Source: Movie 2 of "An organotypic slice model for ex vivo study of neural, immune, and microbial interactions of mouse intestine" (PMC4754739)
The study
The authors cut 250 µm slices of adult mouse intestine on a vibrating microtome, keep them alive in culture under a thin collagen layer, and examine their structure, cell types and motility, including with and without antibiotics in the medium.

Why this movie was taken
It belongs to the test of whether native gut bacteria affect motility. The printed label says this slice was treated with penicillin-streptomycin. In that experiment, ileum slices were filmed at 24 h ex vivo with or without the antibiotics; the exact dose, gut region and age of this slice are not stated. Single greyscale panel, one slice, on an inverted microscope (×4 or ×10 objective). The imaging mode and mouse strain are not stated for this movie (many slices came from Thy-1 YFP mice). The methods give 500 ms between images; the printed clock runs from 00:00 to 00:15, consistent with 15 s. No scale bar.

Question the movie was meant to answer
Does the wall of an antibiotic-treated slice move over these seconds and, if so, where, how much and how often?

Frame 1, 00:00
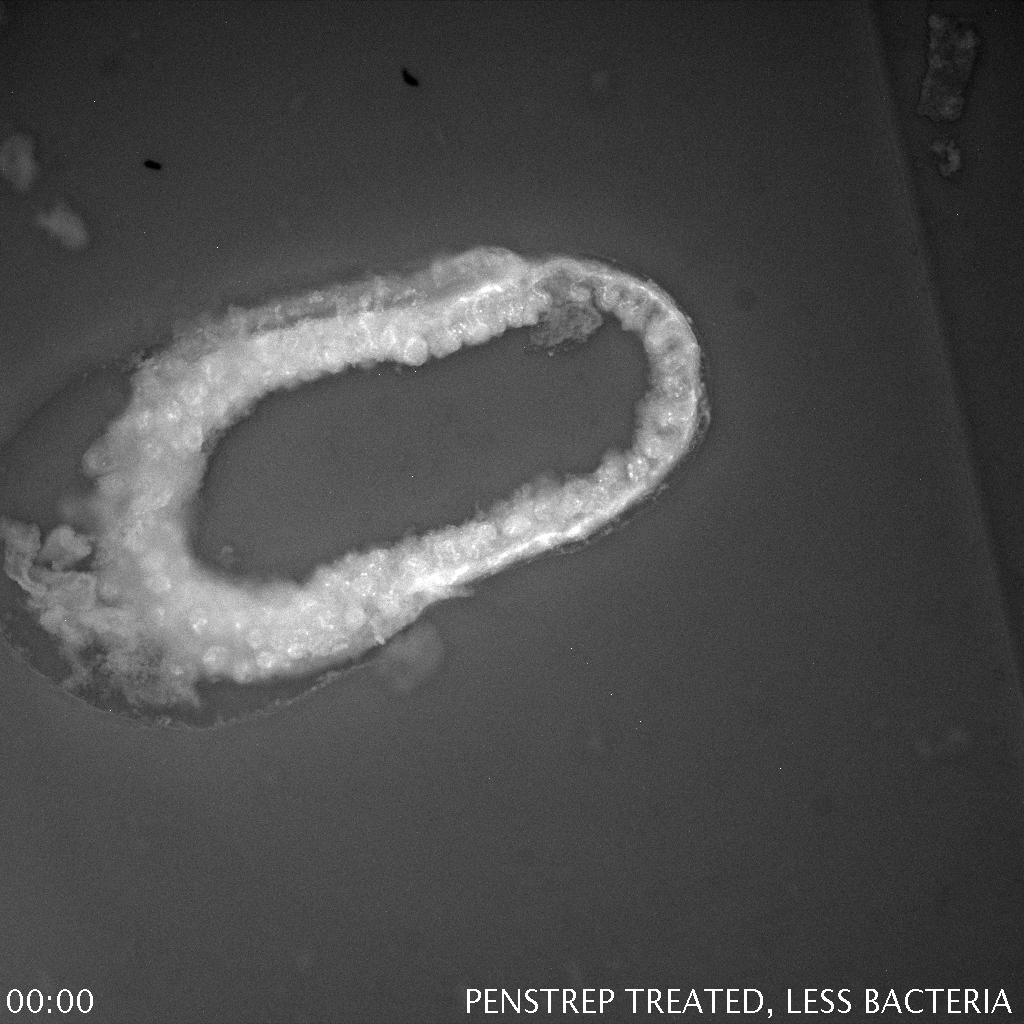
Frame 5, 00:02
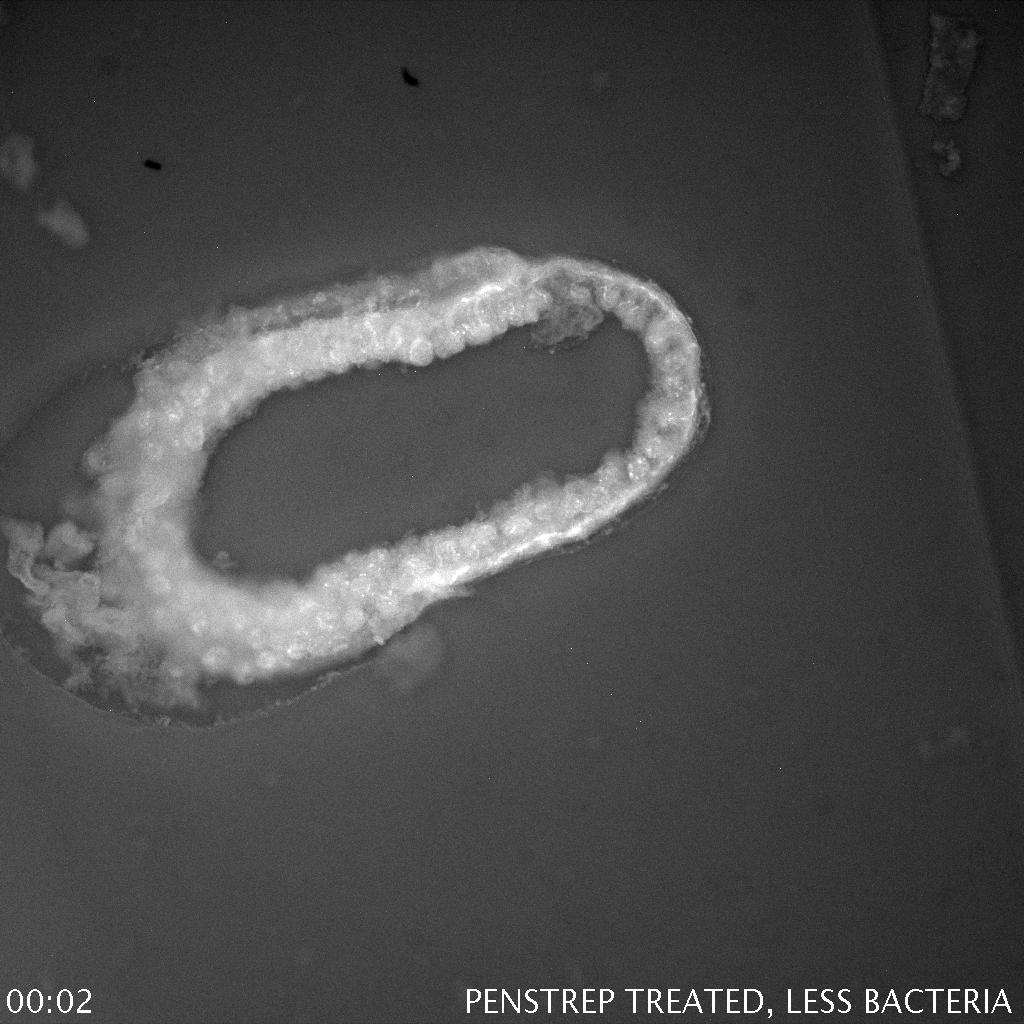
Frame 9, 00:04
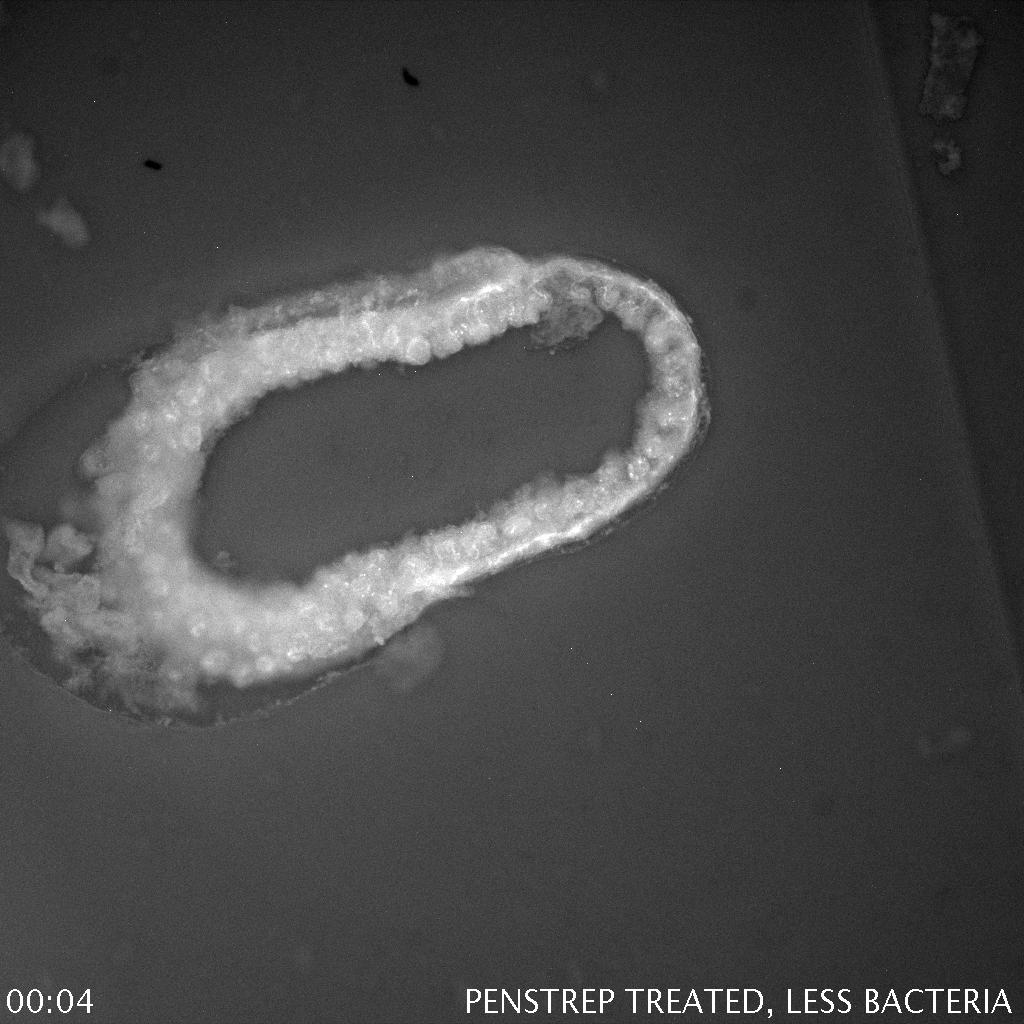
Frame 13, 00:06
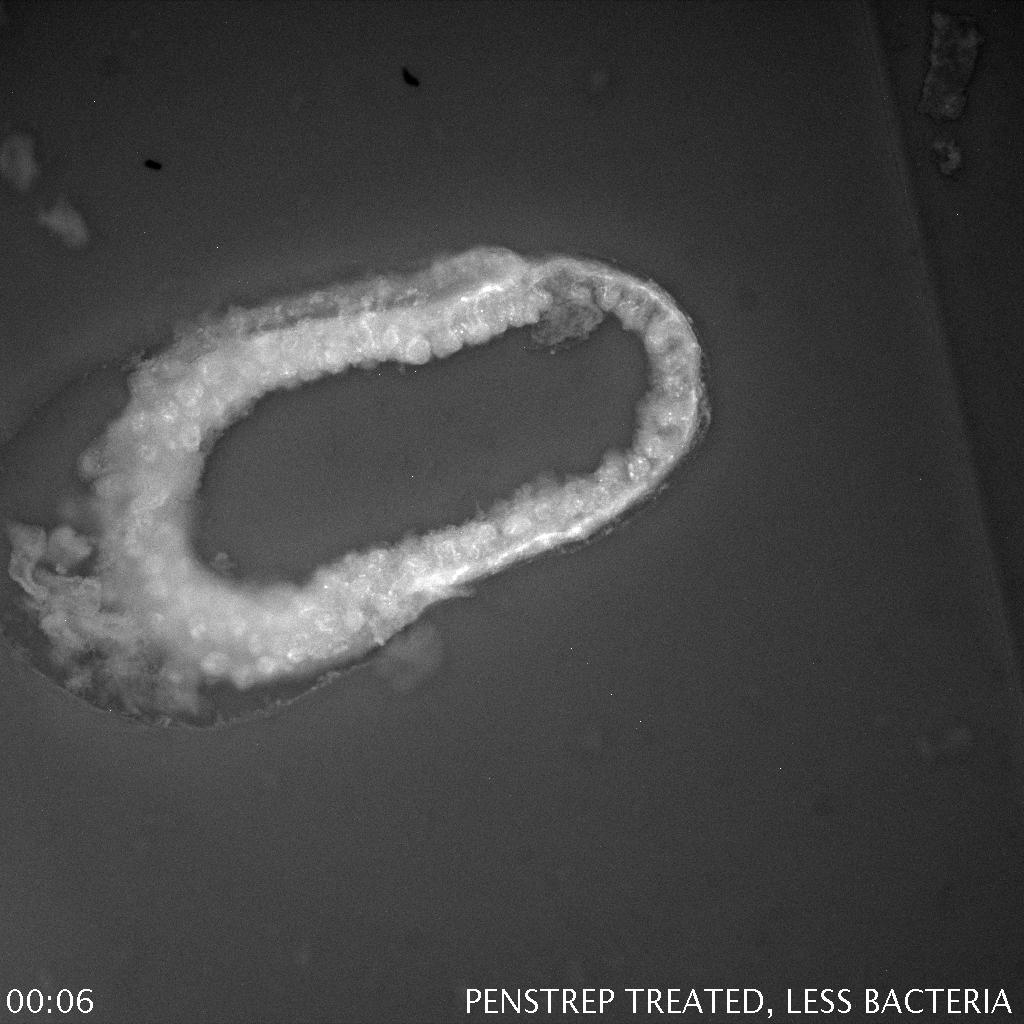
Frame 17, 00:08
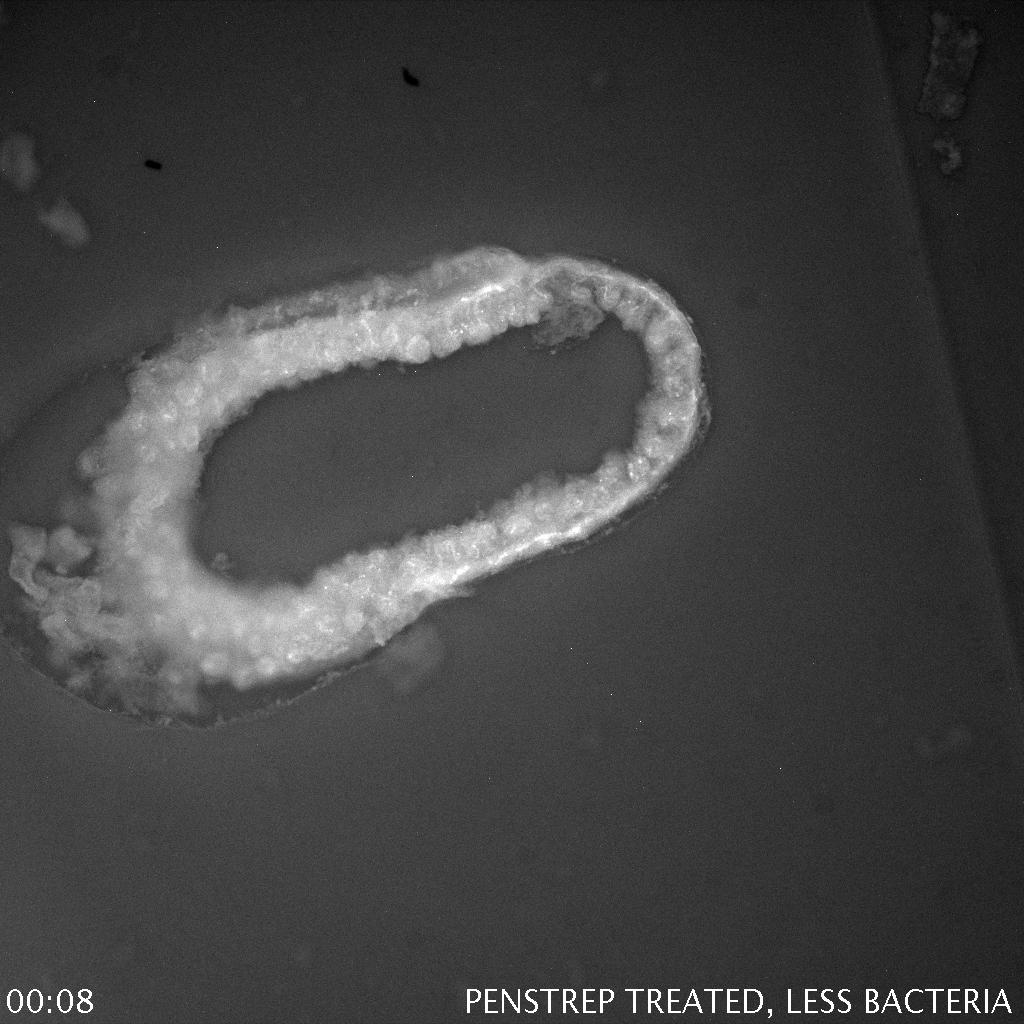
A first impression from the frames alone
The muscle coat may be an open C with its ends near the two bright streaks. Seen: a thin bright rim follows the narrow end and becomes brighter, with a small outer spur on the opposite wall, near where each long wall thickens. No such rim continues round the broad end. Inference: muscularis may have been torn or stripped from the broad end, its free ends retracting and bunching at the streaks. An open C would pull attached mucosa toward the narrow end without constricting the lumen, which matches the direction and shape of the large pull and would explain why the broad end drifts freely. The low force would then come from cutting damage, not from antibiotics. The streaks could instead be folded serosa, collagen or bright edges of the tissue.

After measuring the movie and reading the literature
Gut slice held at one end; tear unproven
In the filmed antibiotic-treated gut slice the outer coat cannot be followed all the way round, but one bright streak is clearly not where the coat ends, and an untreated slice with a continuous-looking coat is also still at one end and pulled toward it, so a torn C of muscle is neither shown nor needed to explain the movement.

What cannot be tested comes first: no muscle was stained in the filmed slice, and there is one slice per condition. Whether the coat is torn stays open.

The first reader described the picture correctly. A thin bright rim follows the narrow end, is brightest on the two long walls, and does not pass round the broad end. What was missed is a separate, dimmer outer coat that continues about 300 pixels past the upper streak. The paper's Fig. 4 labels a similar dim outer band as muscle. So the upper streak is not the coat's end. Farther round, shreds and lobules hide the anatomy. Along the lower broad end the coat first seemed missing over a long stretch, but finer sampling brings parts back; the clean gap is about 7% of the wall. Damage there is plausible and unproven.

The untreated slice is the useful comparison. Its coat can be followed over the whole loose part, in every sampled bin, yet it too has a thin rim at one still end, bright streaks, and a pull along the long axis with almost constant lumen width. Rim, streaks and pull direction therefore do not require a tear, in the one comparison available.

A simpler cause is attachment. In 2 of 2 movies the wall is nearly still where it meets its agarose mould and moves where it has come away; no sampled point near the mould moved more than 3 pixels (0 of 36 and 0 of 25). Some far points were still as well, the outline was drawn by eye, and neighbouring points are not independent. That agarose holds the tissue is my inference.

In the one pull filmed in the treated slice, the upper wall moves 8-9 pixels, while the lower streak and spur move 0.2 pixels or less. Shortening, about 6%, lies beside the upper streak. This last point is what an active upper muscle end would give, but passive compression against the still end would give it too. A C pulling from both ends is not seen. The lumen shrinks by 2.2%.

The paper reports maintained muscle and plots contraction rates (Fig. 8), not coat gaps or attachment. In guinea-pig ileum, cutting depresses circular-muscle signalling for up to an hour; that is related, not the same.

The treated slice made one clear pull and the untreated one six. With one slice each, neither damage, attachment nor antibiotics can be blamed. The finding is best kept as a note on preparation.

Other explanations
1. Open C as proposed, both ends retracted at the streaks (about 8%). For: coat not traceable all round; shortening lies beside the upper streak; bulge and spur could be bunched tissue. Against: coat continues past the upper streak; the lower streak and spur are still in the 1 pull seen; shoulder reappears at s=970-1010 beside the lower streak; long-axis pull occurs with a continuous coat in 1 of 1 comparison.
2. Real coat gap somewhere at the broad end, not ending at the streaks (about 40%; compatible with the best explanation). For: shreds; shoulder missing at s=870-950. Defocus alone is disfavoured since Movie 1's coat shows where local sharpness is 0.5-0.7, lower than in the gap, 1.2-1.6. Against: gap small and bin-dependent.
3. Coat present all round but hidden by bulging mucosa, tilt or thinness (about 45%; alternative to 2). For: 250 um slice, one focal plane, no stain, lobules. Against: shreds suggest damage.
4. Streaks are folded serosa, collagen, submucosa or bright edges (about 60% as their identity, compatible with the best explanation). For: streaks occur in Movie 1 inside the continuous coat zone. Against: no label.
5. Imaging artefact (<3%).
6. Antibiotics caused the low activity: cannot tell with one slice per arm.

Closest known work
PMC4754739 (opened): the source. Same slices; mucosa detaching after 48 h of contraction, muscle maintained. Differs: no torn coat, no end held by agarose. PMC4141521 (opened, passages): nearest for 'cutting damage lowers muscle function'. Re-cutting guinea-pig ileum halved inhibitory junction potentials and reduced dye coupling, equally 1 and 4 mm away, recovering within 60 min. Differs: transient electrical effect, no coat gap, no slice. PMC7002535 (opened, passages): same group's 250 um agarose slices; passages found say nothing on coat continuity. PMC11240565 (title and opening only): human mucosa and muscularis slices made separately. What is left as new: only the unpublished, one-slice-per-arm remark that these slices are still where they meet the mould. Eight searches of titles and abstracts found no open-C report.

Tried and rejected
Streaks as coat ends: rejected for the upper, unsupported for the lower. My own first reading of a large gap (s=840-1080): narrowed after finer bins showed coat at 850 and 970-1010 and because s>1030 belongs to the held narrow end, where Movie 1 also lacks a shoulder. Rim/wall ratio: too noisy to detect a coat. Mucosa sliding under coat: patches gave 1.1-3.5 px for coat against 8-9 px for mucosa, flow gave 5-8 px for coat; not claimed. Late-frame strain bands in blurred tissue: not interpreted. Defocus as sole cause of the gap: disfavoured, not excluded. The -6% site could be active muscle or passive compression against the still end; not separated.

